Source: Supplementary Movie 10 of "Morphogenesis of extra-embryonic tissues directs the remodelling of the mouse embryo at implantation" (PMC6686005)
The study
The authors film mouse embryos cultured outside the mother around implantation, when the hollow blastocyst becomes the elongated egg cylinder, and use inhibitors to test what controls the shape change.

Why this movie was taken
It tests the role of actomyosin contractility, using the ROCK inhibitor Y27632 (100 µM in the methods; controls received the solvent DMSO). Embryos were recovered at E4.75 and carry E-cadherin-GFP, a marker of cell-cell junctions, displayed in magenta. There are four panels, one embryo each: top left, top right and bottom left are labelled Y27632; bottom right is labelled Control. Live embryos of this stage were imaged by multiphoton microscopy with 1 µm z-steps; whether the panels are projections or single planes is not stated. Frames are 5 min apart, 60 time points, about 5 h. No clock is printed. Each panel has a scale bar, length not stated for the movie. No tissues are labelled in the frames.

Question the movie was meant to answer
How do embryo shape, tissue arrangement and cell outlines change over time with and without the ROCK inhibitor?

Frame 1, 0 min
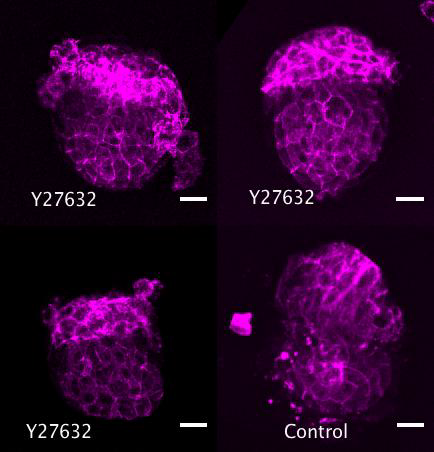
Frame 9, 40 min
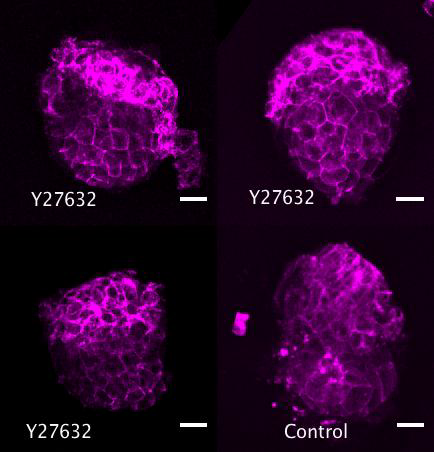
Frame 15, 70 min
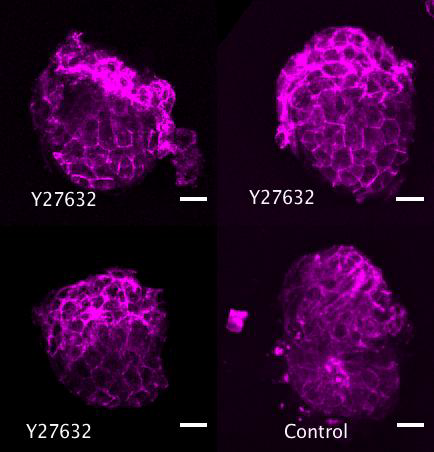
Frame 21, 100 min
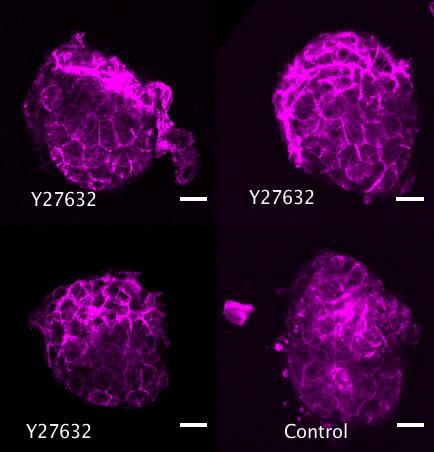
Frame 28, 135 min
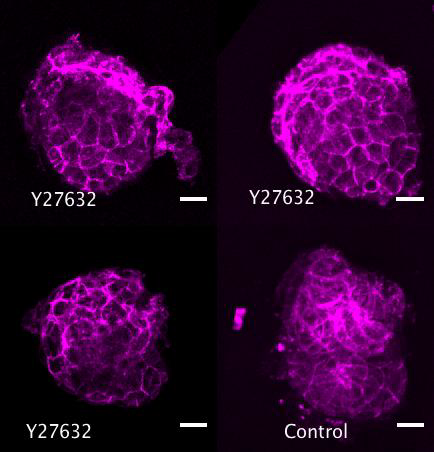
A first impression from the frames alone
Cap edge advances toward the dome tip on one flank despite ROCK inhibition, like one-sided epiboly. Seen: between 40 and 135 min the cap edge, marked by a dense granular tuft, runs down one flank toward the tip knob. My rough reading of the close-up is that the in-view distance from edge tuft to knob falls by about a third. The edge on the opposite flank does not descend to match. A rotation in the image plane would preserve that distance, so it cannot be the whole explanation. A roll out of the plane still could be. Inference: trophectoderm that cannot fold inward may slide or spread outward over its neighbour, so lower contractility would redirect the movement rather than stop it. The granular edge could be an active margin or a piled-up rim.

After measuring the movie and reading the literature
Outer cap spreads outward when contractility is blocked
In two of three filmed mouse embryos given a drug that weakens cell contraction, the outer cap that should fold inward moves down over or against the neighbouring tissue, but the flat movie cannot show whether one sheet truly covers the other.

What cannot be shown comes first: the movie has one channel and no depth, so nobody can tell from it whether the cap lies over its neighbour. The test that could replace 3D tracking holds only if the near face dominates the picture.

In a normal embryo the trophectoderm cap folds inward and the visceral endoderm rises to cover it. The source paper argues that ROCK inhibition stops both. The first reader saw the cap edge run down one flank instead.

That movement is real. In the top-right embryo the distance from edge tuft to tip knob falls from 110 to 68 pixels between 40 and 135 min, and the edge travels 40-55 degrees along the outline. The body turns by about 24 degrees. Displacement peaks at the cap edge and falls off on both sides, so the margin lengthens behind the edge while the dome flank shortens or is hidden ahead.

A roll out of the plane remains the main doubt. Near-face flow gives about 7 degrees, against the 50 or so needed. Synthetic rolls are recovered when the back face is dim, mostly even at 60% brightness, but not at equal brightness.

Two of three treated embryos show the advance. In the bottom-left one it occurs on both flanks with a nearly still dome, though its late frames look like a section. In the top-left one the edge tuft does not advance and the left cap moves the other way. The single control, by eye, has no descending cap. The two other movies opened contain no inhibitor; there the endoderm goes over the cap.

The paper holds the evidence without this reading. Supplementary Fig. 11a draws the descending border on this embryo. Fig. 6h, one 12 h section, has Gata6-negative cells outside Gata6-positive ones, the reverse of its control. Supplementary Fig. 6 shows flattened, irregular trophectoderm after blebbistatin at an earlier stage, without an endoderm marker. The text describes only failed folding and failed spreading.

My inference is that a cap unable to constrict can spread distally. Compression of the dome, or a flap settling down, may account for part or all of it. 'One-sided epiboly' goes too far: both flanks take part in one embryo, the other edge moved early here, and no active margin is shown. The nearest opened work is on stem-cell embryos, where blebbistatin equalises stiffness and disrupts sorting, and trophoblast cells envelop when endoderm cells are few. What is new is the measured edge advance in two embryos and its link to Fig. 6h. I found no paper stating that link, within openly licensed papers only.

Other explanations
Percentages overlap, as some can act together.
1. In-plane rotation alone: rejected; body about 24 deg, edge about 50 deg, and dome neighbours move less than the edge.
2. Out-of-plane roll, or a tilted margin brought to the outline: about 25%. For: the right tuft keeps about 140 px to both left tuft and knob while left tuft-knob shrinks, as a roll near 50 deg could give; an embryo in Movie 8 ends end-on; roll is hidden from the fit if near and far faces are equally bright. Against: with a back face at 60% brightness about 90% of the roll is still recovered in top right (60-70% in bottom left), yet only about 7 deg is measured; dome landmarks in bottom left stay put.
3. Loose flap of remaining mural trophectoderm folding down: about 10-15%. For: overhanging tuft at f1-17. Against: the cap behind it also outruns the body (-35 at seed 225), one well-returning trace.
4. Dome flank compressed as the embryo rounds up, no overgrowth: about 30%. For: smooth rise of displacement ahead of the edge; falling aspect ratio. Against: Fig. 6h layering.
5. Focus change turning surface into section: about 5% top right (surface polygons persist to f60); serious for bottom left, whose late frames look sectioned.

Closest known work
PMC6686005 (source; opened): same embryo with the border drawn; reads failed folding and failed VE spreading.
PMC9481465 (opened, passages): nearest mechanism. In stem-cell ETX embryos blebbistatin lowers TS and ES cortical stiffness to XEN level and sorting is lost; with few XEN cells, TS cells envelop the structure. Same: tension and cell supply decide which tissue is outside. Differs: aggregates, no filmed cap edge.
PMC7816124 (opened, passages): 100 uM Y27632, 20 h attachment culture; epiblast a flat disc or spread over primitive endoderm. Differs: epiblast, fixed.
PMC8826647 (opened, passages): tension release in trophectoderm permits constriction and invagination. No ROCK-inhibitor spreading in passages read.
PMC10157138 (opened, passages): disputes ExE folding in intact embryos; folding seen where Reichert's membrane was removed.
PMC10403547 (abstract only): Y27632 delays 3D segregation of cell types.
Left as new: the measured distal advance of the cap edge beyond the body's turning in 2 of 3 treated embryos, and linking it to the layering in Fig. 6h.

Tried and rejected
Measurements against the reading: top-left edge tuft -1.5 deg and its left cap +9 to +10 deg away from the tip, though right-flank cap seeds move +4 to +11 toward it; equal-brightness back face makes the flow fit miss roll and inflate in-plane turning from 1.3 to 2.5 deg per step; bottom-left edge seeds at 160-180 fail the backward check (23-28 deg), so its edge rests on seed 190, the brightness profile and the pictures; worst-case edge advance is 40, not 50 deg; some fits explain little variance (0.33-0.4 in two steps).
Also set aside: tuft-knob distance alone, which a roll can shorten; flow at the tuft itself, which lags the hand mark; control kymograph, contaminated by label pixels and outline jumps, so the control is judged by eye; micrometres, as the movie bar length is not stated.

